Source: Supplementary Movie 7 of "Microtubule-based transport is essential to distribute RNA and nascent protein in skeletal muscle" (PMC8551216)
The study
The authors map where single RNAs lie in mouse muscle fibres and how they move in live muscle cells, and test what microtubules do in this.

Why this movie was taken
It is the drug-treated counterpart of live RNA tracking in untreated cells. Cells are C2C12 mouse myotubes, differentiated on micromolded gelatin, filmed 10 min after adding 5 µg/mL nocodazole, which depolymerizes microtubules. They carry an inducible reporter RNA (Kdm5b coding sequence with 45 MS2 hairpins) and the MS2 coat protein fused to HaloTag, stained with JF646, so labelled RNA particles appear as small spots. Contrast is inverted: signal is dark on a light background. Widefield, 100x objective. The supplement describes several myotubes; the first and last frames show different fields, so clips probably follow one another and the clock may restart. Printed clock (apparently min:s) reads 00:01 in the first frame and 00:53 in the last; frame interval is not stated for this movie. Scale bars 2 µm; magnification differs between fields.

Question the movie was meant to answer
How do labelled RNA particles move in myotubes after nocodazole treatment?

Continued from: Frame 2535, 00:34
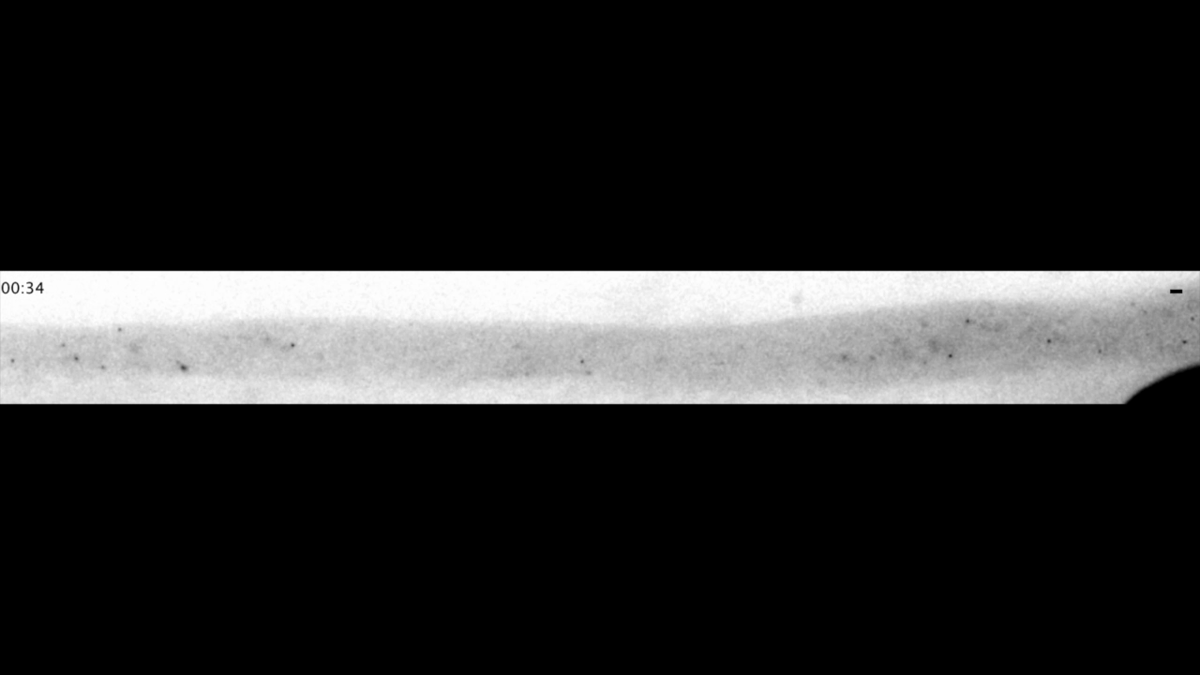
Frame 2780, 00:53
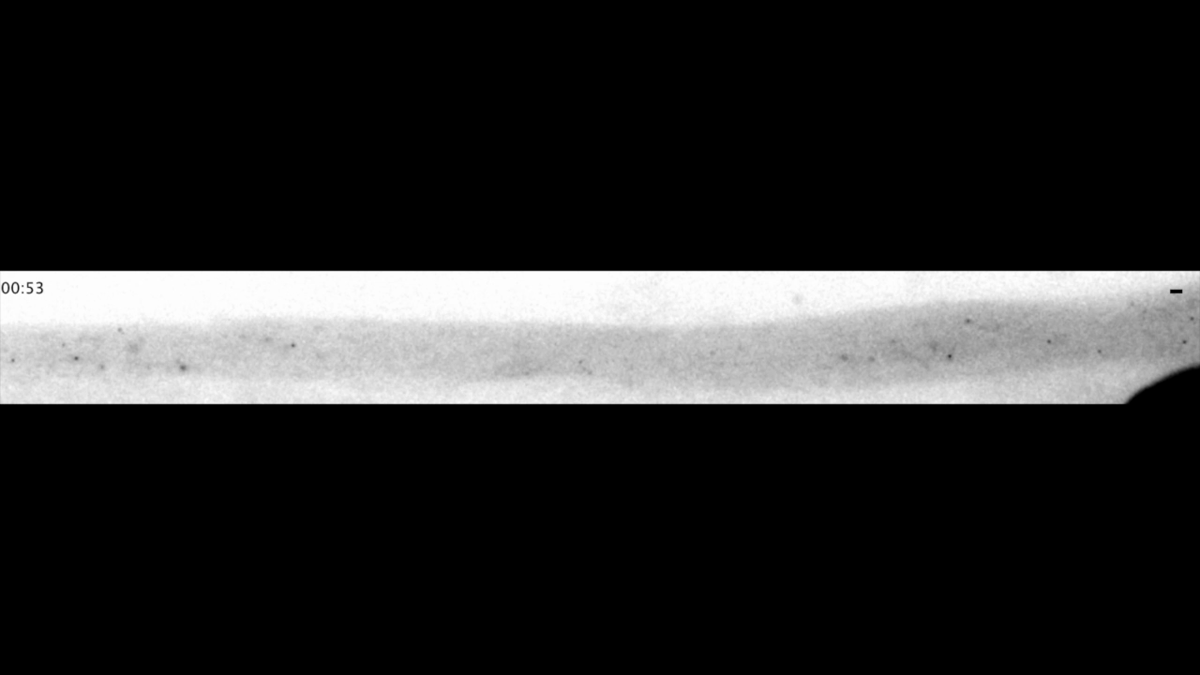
The RNA particles of this third myotube mostly stay confined for another 19 seconds, and none makes a run along the axis or spreads into the sparse middle stretch. The isolated particle near the nucleus-like body stays within roughly 0.1 µm throughout, as tightly held as anything in this cell. A few others, including the two neighbours in mid-cell, wander 0.2 to 0.4 µm and are probably caged more loosely. The dim particle that had crept towards the cell's lower margin goes about half a micrometre further and then settles, so its displacement was lasting rather than a rattle about one site.

Overall, displacement in this cell keeps growing slowly with time, giving an effective mobility of roughly 0.0001 to 0.0002 µm²/s. That is far below free diffusion, but it is not complete arrest.

The touching pair remains together and ends more compact, still consistent with either a shared assembly or adjoining pockets. One of the two mid-cell neighbours holds its site but looks weaker at the end, against a field that has stayed dimmer since the brightness step, so RNA loss need not be invoked.

The cell edge and nucleus-like body hold still, so no bulk movement masks transport. All three myotubes now agree on confinement of most RNAs after nocodazole, with occasional exceptions; the cause remains open without untreated tracks.

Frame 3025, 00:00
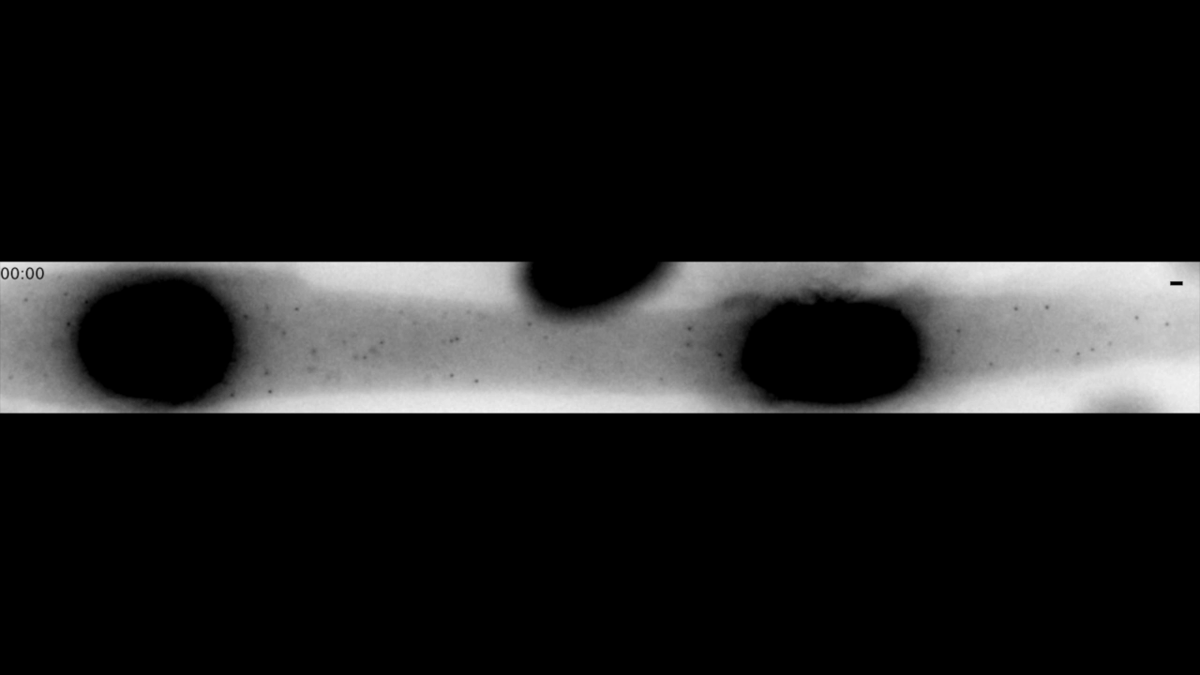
The RNA particles of this fourth treated myotube, filmed from a restarted clock, are spread along a cell with two intensely labelled nuclei about 110 µm apart, so they show where RNA had got to but not yet how it moves. Some forty clear or faint particles are visible. They are most numerous within roughly 40 µm of one nucleus, sparser midway, and present again up to about 40 µm beyond the other.

Unlike the second myotube's tight crowd, this looser spread suggests that RNAs had time to leave their nuclei. With the low mobility of the confined particles in the earlier cells, ten minutes of diffusion would carry them only about half a micrometre, so most probably dispersed before the drug acted. Which nucleus made them is unknown.

The nuclei probably look larger than they are, because saturated coat-protein signal and out-of-focus glow widen them and could hide perinuclear RNAs. The third nuclear body, at the upper edge, may belong to a neighbouring cell.

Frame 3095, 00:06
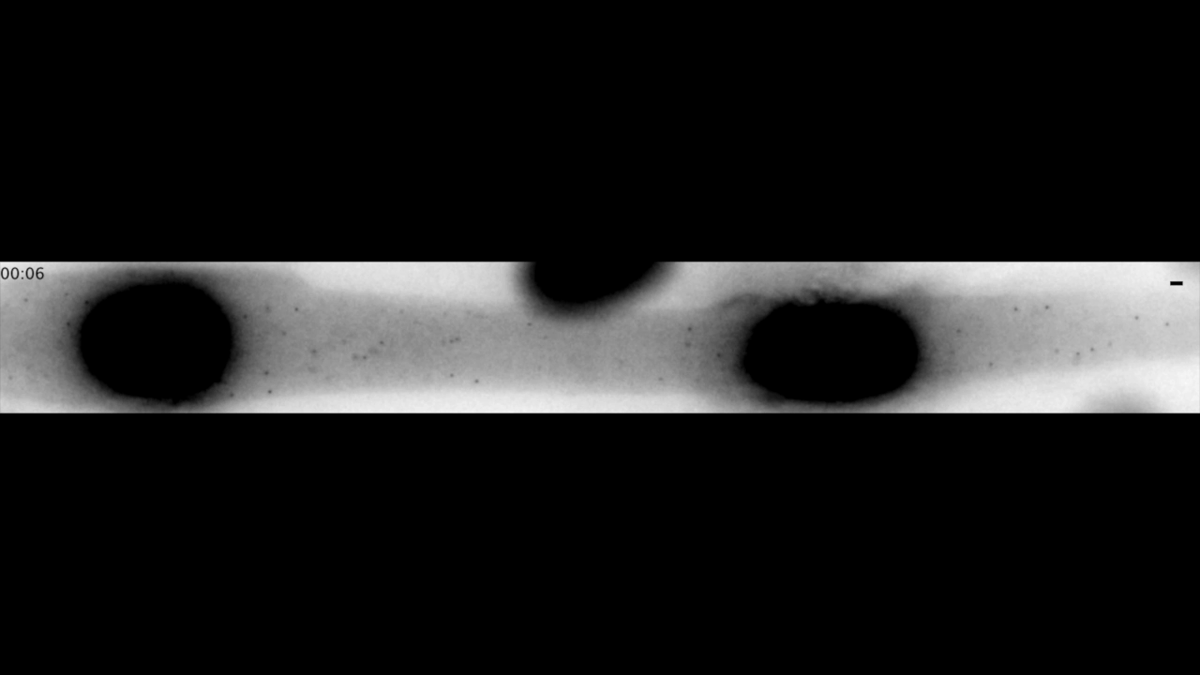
Most RNA particles in this fourth myotube hold their sites over the first six seconds. The clear ones between the nuclei and beyond the second nucleus shift by about 0.1 µm or less, close to the measurement limit, and none runs along the axis. A motor at 1 µm/s would have carried one about 6 µm, and free diffusion at 0.1 µm²/s about 1.5 µm. Six seconds is too short, however, to separate tight tethering from looser caging.

A faint particle beyond the first nucleus, near its upper margin, behaves differently. It shifts roughly 1 µm and partly back within these seconds, while a sharp neighbour about 3 µm away does not move. The whole cell therefore is not shifting, and this RNA probably sits in a looser space.

Below the third nuclear body, a dim particle flickers near the detection limit but stays at its site beside a steadier neighbour, so its flicker is probably noise rather than RNA loss. The fringe along the cell edge by the second nucleus keeps its tufts. The nuclei's slight apparent shrinkage follows a field-wide drop in brightness and falling coat-protein signal, not contraction.

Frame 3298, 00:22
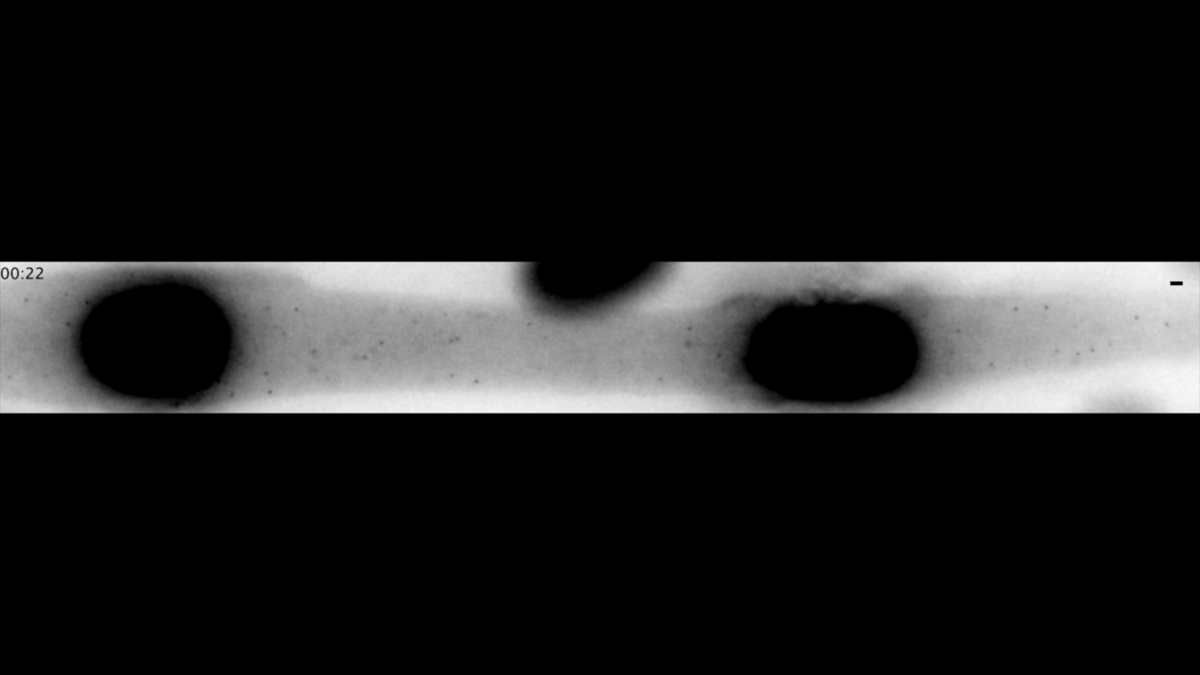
The clear RNA particles in this fourth myotube remain caged for another 16 seconds, and the longer wait adds what six seconds could not. Their displacement has grown only slightly: once measurement error is allowed for, those between the nuclei and beyond the second nucleus have typically moved about 0.05 µm from their sites, whereas free diffusion at 0.1 µm²/s would have taken them about 2.5 µm. The apparent mobility is only about 0.00003 µm²/s, several times lower than in the earlier cells, and none of them runs along the axis. Neighbours in the mid-cell group keep their arrangement.

The faint particle above the first nucleus's outer side goes on wandering, ending nearly 2 µm from its start, while its sharp neighbour stays put. Its path reverses and is irregular, so loose diffusion is a better fit than a motor run, though it is faint enough that its track is less certain than the others.

The fringe beside the second nucleus keeps the same tufts, so there is no sign that the cell surface there is ruffling. The third nuclear body recedes only slightly, so falling coat-protein signal remains more likely than movement.

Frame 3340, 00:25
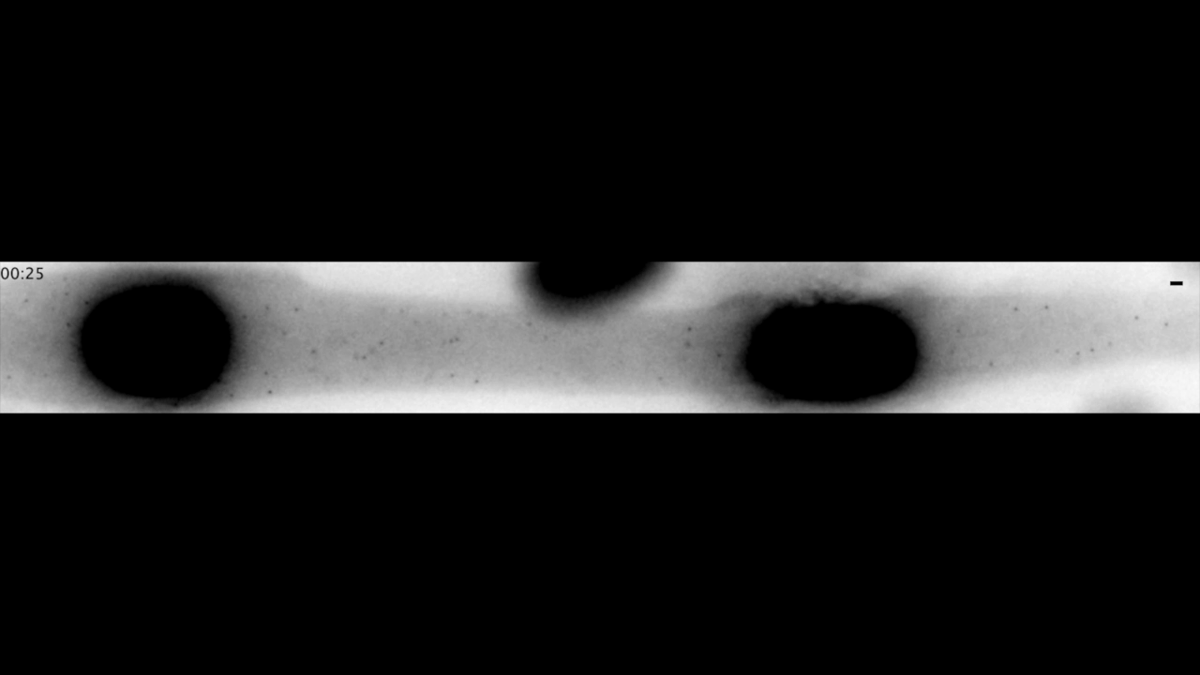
The clear RNA particles in this fourth myotube stay at their sites for another three seconds. Four between mid-cell and the second nucleus shift by no more than about 0.1 µm, near the measurement limit, and keep their spacing. A motor at 1 µm/s would have moved one about 3 µm, and free diffusion at 0.1 µm²/s about 1 µm. So even over a few seconds these particles are held tightly.

One of the four stays broad and weaker throughout, while its neighbour 2.5 µm away stays compact. It probably sits steadily at another depth, which suggests restraint in depth too, although a loose RNA assembly could look similar. Particles of the mid-cell group look weaker as the whole field dims slightly, without moving away, so RNA loss need not be invoked. The fringe by the second nucleus keeps its form.

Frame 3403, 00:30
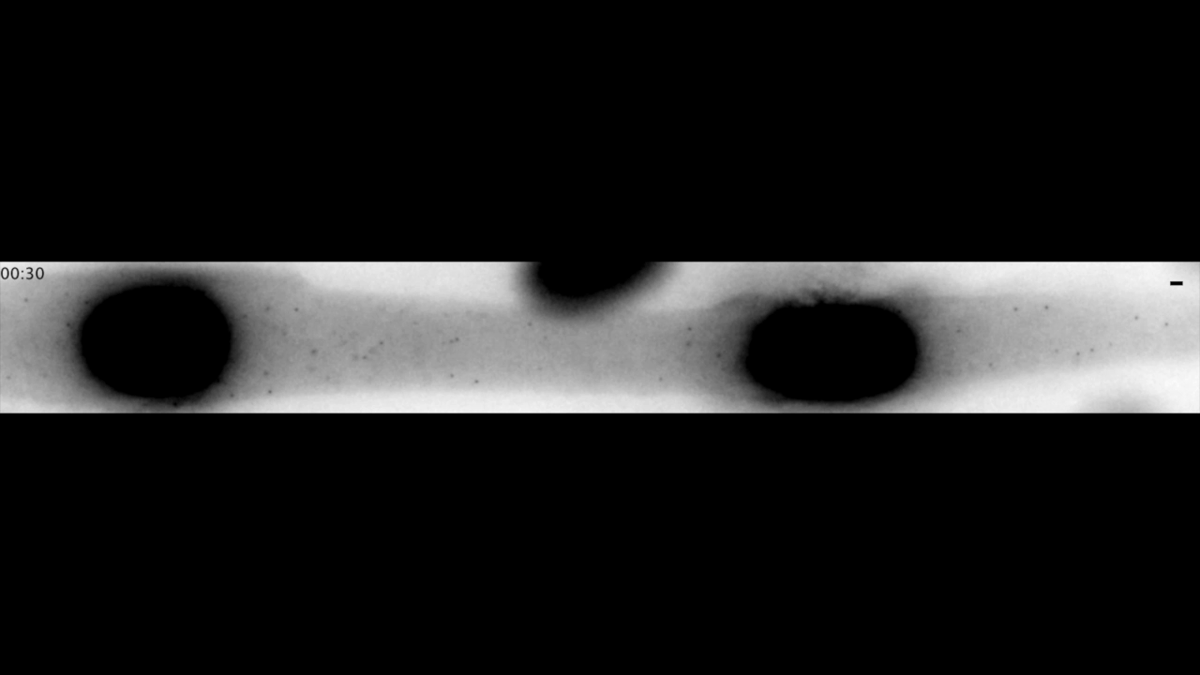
The clear RNA particles in this fourth myotube remain caged for another five seconds, and the tightest are held almost rigidly. Beside the second nucleus, the compact particle, its broad neighbour and a third nearer the nucleus each stay within about 0.1 µm. Free diffusion at 0.1 µm²/s would have carried them about 1.4 µm, and a motor at 1 µm/s about 5 µm. The mid-cell group also keeps its arrangement, and none of these runs along the axis.

The broad particle looks a little sharper or weaker from moment to moment, but averaged over a few seconds its width and strength do not change beyond noise. It therefore still fits an RNA, or a small RNA cluster, held steadily slightly above or below focus. Its neighbour also keeps its sharpness, so the cell's focus has not shifted.

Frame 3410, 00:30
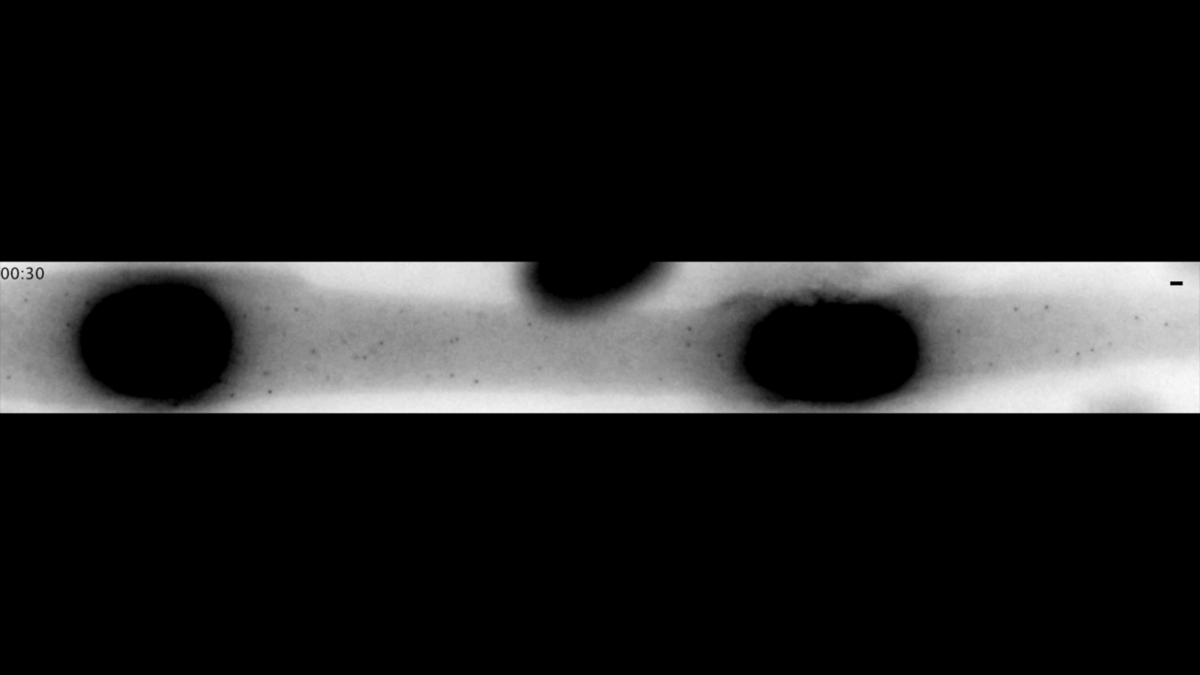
The clear RNA particles in this fourth myotube stay caged over the roughly half second between these frames. Beside the second nucleus, the compact particle, its broad neighbour and the third, nearer the nucleus, all shift by about 0.1 µm or less, which is within measurement error for such spots. A fainter particle near the lower edge also keeps its site. The mid-cell group keeps its arrangement.

The whole field darkens slightly in this single step, so contrast along the cell edge and around the nuclei changes without any structure moving. The fringe above the second nucleus keeps the same tufts, and it differs between these frames no more than between any other two neighbouring ones. There is therefore no sign of fast ruffling or of a flapping membrane fold here, and half a second adds little to the evidence for confinement.

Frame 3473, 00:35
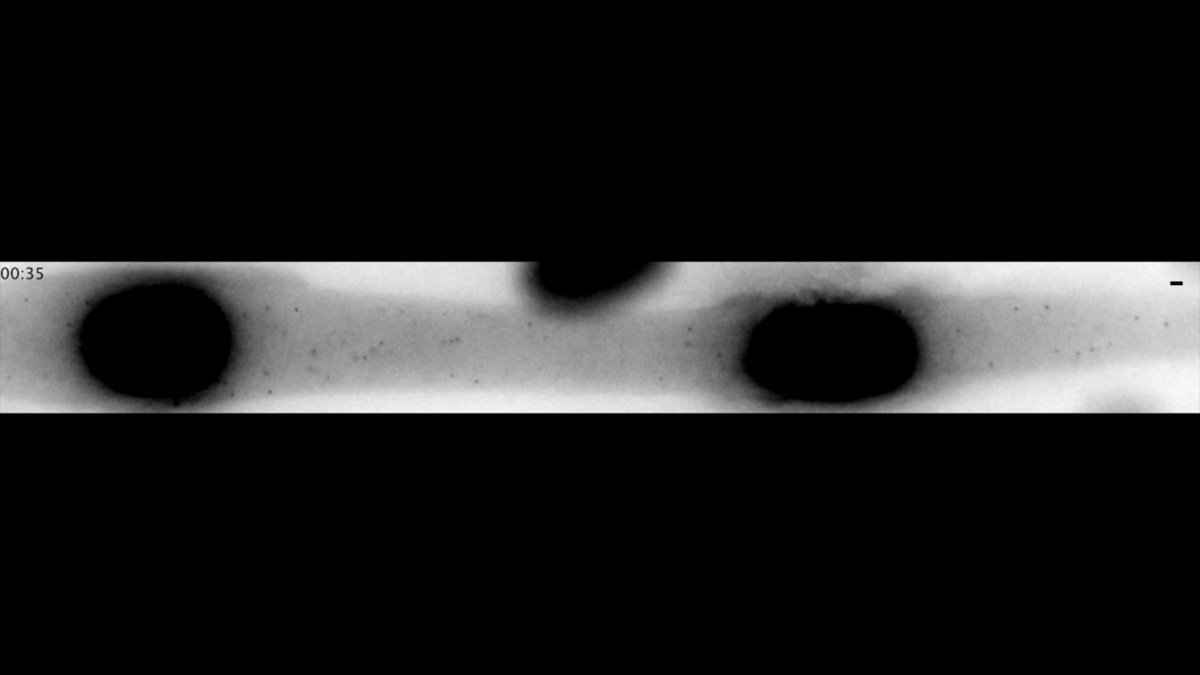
The clear RNA particles in this fourth myotube stay caged for another five seconds, and the particle-poor stretch of cytoplasm between mid-cell and the second nucleus gains none. No clear particle crosses it in either direction, so the RNAs on its two sides are not visibly exchanging. Only very faint spots flicker there, and with so little contrast they could be dim RNAs slightly out of focus or noise in the coat-protein haze.

Elsewhere, the close mid-cell pair, the compact particle near the lower edge and those beyond the second nucleus remain within about 0.1 µm. Some of the looser mid-cell group look weaker in single frames but stay in place, so RNA loss need not be invoked.

The fringe above the second nucleus keeps the same tufts at the same positions. Whatever it is, perhaps a folded edge of this cell or its neighbour, it does not rearrange on this time scale, so it offers no evidence of an active surface beside the still RNAs.

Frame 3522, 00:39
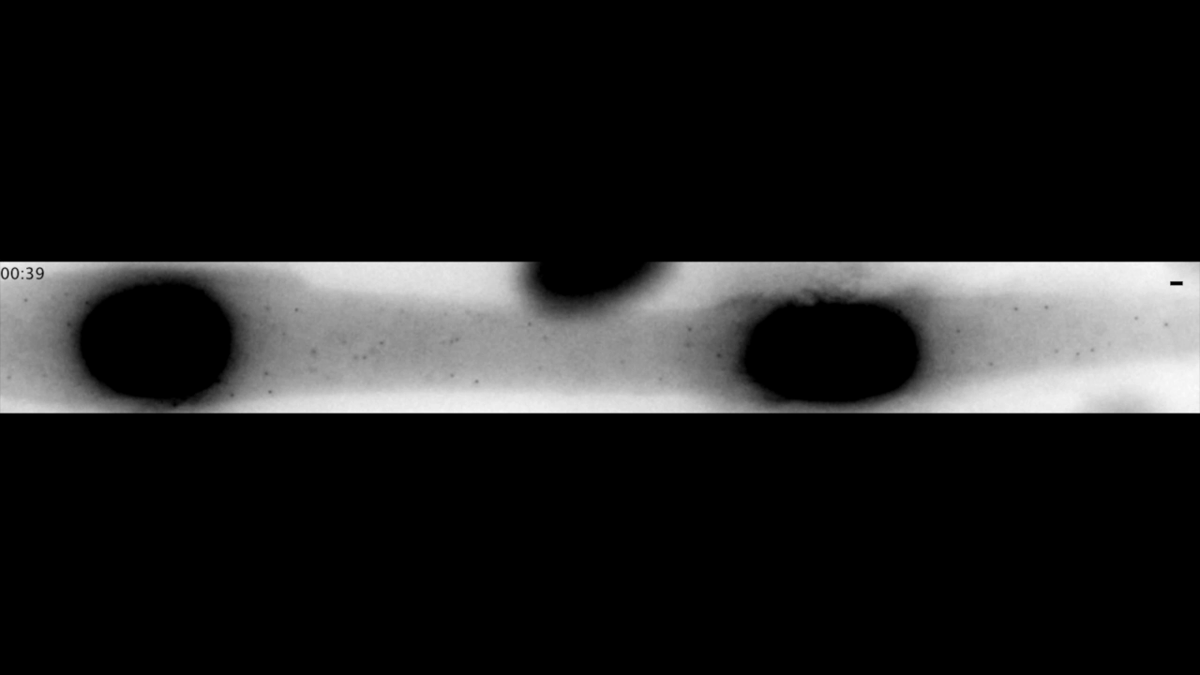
The clear RNA particles in this fourth myotube stay caged for another four seconds, and the four between mid-cell and the second nucleus keep nearly the same spacing, each within about 0.1 µm of its site. Free diffusion at 0.1 µm²/s would have carried them about 1.3 µm, and a motor at 1 µm/s about 4 µm. Their fixed arrangement also argues against local contraction or cytoplasmic streaming here, either of which should stretch or shear the group.

The broad particle stays broad and its neighbour 2.5 µm away stays compact, so the difference between them is lasting, as expected if they are held at different depths. The particle nearest the nucleus and the one near the lower edge seem to weaken and recover, but the brightness of the whole field also falls and rises in these seconds, so no movement in depth is needed to explain it.

Below the third nuclear body, a dim spot is still present at the site where it lay earlier, close to the detection limit. It is a persistent, confined RNA rather than a new arrival.

